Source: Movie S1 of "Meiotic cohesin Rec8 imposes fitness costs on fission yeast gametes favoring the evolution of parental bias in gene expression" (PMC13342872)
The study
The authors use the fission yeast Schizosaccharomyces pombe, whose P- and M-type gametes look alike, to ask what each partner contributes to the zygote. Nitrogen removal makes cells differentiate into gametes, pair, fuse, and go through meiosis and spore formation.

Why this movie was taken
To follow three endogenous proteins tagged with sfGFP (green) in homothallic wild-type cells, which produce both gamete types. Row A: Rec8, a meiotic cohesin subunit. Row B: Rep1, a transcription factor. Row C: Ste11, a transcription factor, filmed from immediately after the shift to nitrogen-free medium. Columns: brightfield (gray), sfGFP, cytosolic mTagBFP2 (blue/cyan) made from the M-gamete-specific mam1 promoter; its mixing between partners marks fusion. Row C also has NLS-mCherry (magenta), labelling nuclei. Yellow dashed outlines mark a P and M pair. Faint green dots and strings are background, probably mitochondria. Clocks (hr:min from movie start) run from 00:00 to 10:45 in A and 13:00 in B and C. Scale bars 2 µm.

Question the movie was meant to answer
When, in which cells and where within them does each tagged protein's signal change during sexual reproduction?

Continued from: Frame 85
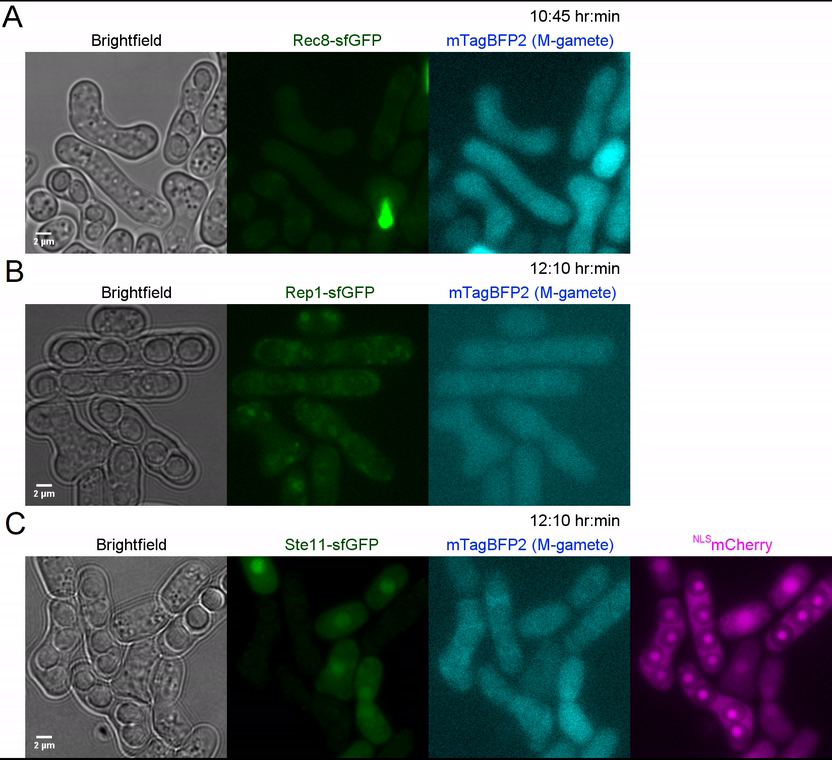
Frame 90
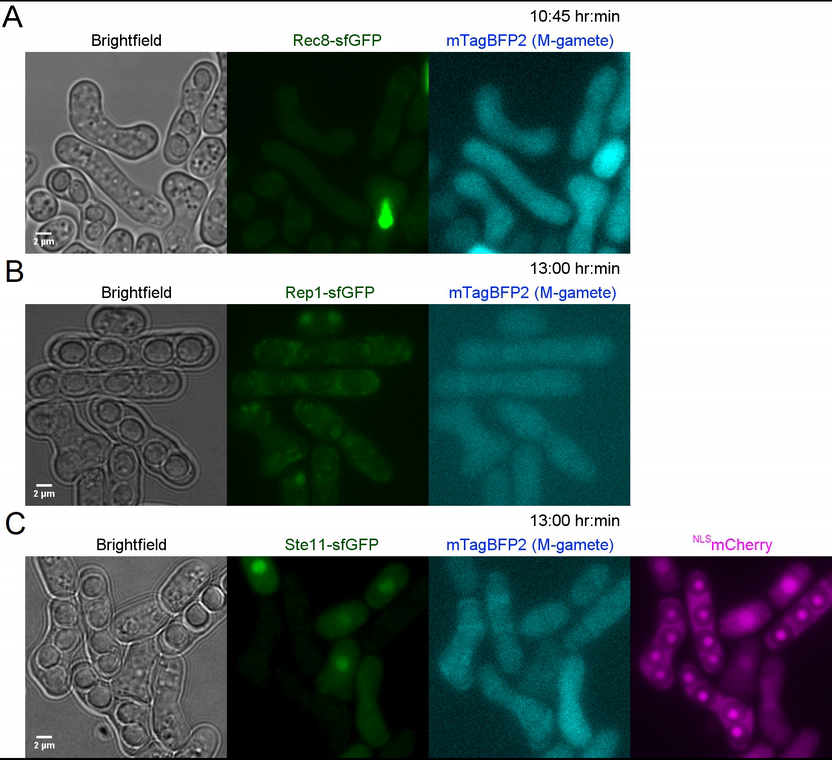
The late row C zygote nearly completes cytoplasmic mixing and keeps Ste11 out of its nuclei. mTagBFP2 becomes almost even between the two halves, the waist at the fusion site widens until the pair forms one smooth rod, and Ste11 stays diffuse with no nuclear peak, dimming modestly. Cell wall remodelling probably enlarges the fusion pore, while Ste11 export and perhaps degradation shut down mating. NLS-mCherry is also nearly diffuse here, so selective withdrawal remains unproven in this pair.

The central unfused, mTagBFP2-poor cell keeps only a weak nuclear Ste11 focus, slightly stronger at 13:00 than before but far below its earlier peak. That rise is too small and too close to the end to show that it is re-entering the mating state. Another unfused cell keeps a strong nuclear signal, whereas no zygote followed here has regained one.

In row B, another ascus along the lower edge reveals rounded spores, without a return of strong nuclear Rep1. Existing row C spores keep their NLS-mCherry-marked nuclei.

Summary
Starved fission yeast gametes switch on mating and meiotic regulators before they fuse, usually in P first, and the zygote then shuts these regulators down in sequence. In row C, Ste11 is nuclear in both partners at 00:00 and strengthens in P within 20 minutes. Rep1 and Rec8 appear in P nuclei before fusion (in the marked pairs, from about 00:20 in B and 00:15 in A).

As cells fuse, Ste11 leaves the nuclei (C, 00:10–00:30 in an edge pair, 02:10–02:30 in two others). Rep1 persists through karyogamy, then fades as the zygotic nucleus stretches (longest B zygote: bright at 02:30, near background by 04:40). Rec8 becomes most intense after karyogamy, on elongated nuclei that oscillate (A, 03:45 and 07:00), consistent with chromosome pairing movements. It drops sharply when the nucleus divides (A, about 05:15–05:45, 09:15 and 10:00), often leaving a weak dot at each end for up to about 30 minutes. This fits separase cleavage on the arms with a spared centromeric pool, as in other work (PMC8061692). In C, zygotes form about four nuclei from 04:30 (edge zygote), 07:30, 08:30 and 09:10, and by 13:00 spores hold NLS-mCherry-marked nuclei without nuclear Ste11.

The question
The movie answers it partly: timing and location are clear, but partner asymmetry rests on few pairs. All three proteins are mainly nuclear. In four pairs Rec8 appears in P before fusion and in M only at or after mTagBFP2 mixing, then peaks in the zygote (A, P 00:15, mixing 00:30, M 00:45 in the marked pair; also 00:45–01:15, 03:30–04:15, 04:30–04:45). One late pair is an exception, gaining Rec8 in both nuclei at 06:45, before mixing. Rep1 usually starts in P, but M gains it while mTagBFP2 is still unmixed and can overtake P (B, 00:00–00:50 in the longest pair, 00:20–01:40 in the marked pair, 02:00–03:50 in another). Ste11 starts in both, with a modest, transient P lead (C, 00:00–01:40), and loses nuclear enrichment after fusion. The late sister pair raised it in both partners together (09:20 and 10:30). The movie cannot show causation or separate new synthesis from protein transfer after mixing.

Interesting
1. Ste11 leaves zygotic nuclei while NLS-mCherry still marks them (C, 00:30, 02:30, 03:50–04:10). Fusion may trigger selective export or degradation that blocks re-mating. I am fairly confident for the four early zygotes, because NLS-mCherry weakens but stays enriched in the horsetail nuclei for hours; the late pair is unclear. Blocking the exportin Crm1 or the proteasome, or following Ste11 in fusion-defective *fus1* pairs, would test this.

2. In the marked B pair, P's Rep1 falls while M's rises before mixing, and P regains it after fusion. P may make a timed pulse, later restored from M. Confidence is low to moderate, since this is one clear pair. Photoconvertible Rep1 expressed in one mating type only would separate transfer from synthesis.

3. Zygotes show two NLS-mCherry masses, then uniform signal for about 10–30 minutes, then four nuclei (C, 06:40–07:30, 07:40–08:30, 08:20–09:20), whereas Ste11 does not return. The position between the two-nucleus and four-nucleus stages fits the nuclear leakiness known at anaphase II (PMC4735346), and I am fairly confident of it. Adding nuclear-pore and spindle markers would confirm the stage.

4. The sisters of one mitosis (C, 01:10–01:30) become P and M, raise and lower nuclear Ste11 together twice, and fuse at 11:30. Pheromone exchange probably couples them; confidence is moderate for one pair. Deleting one pheromone receptor should uncouple the rises.

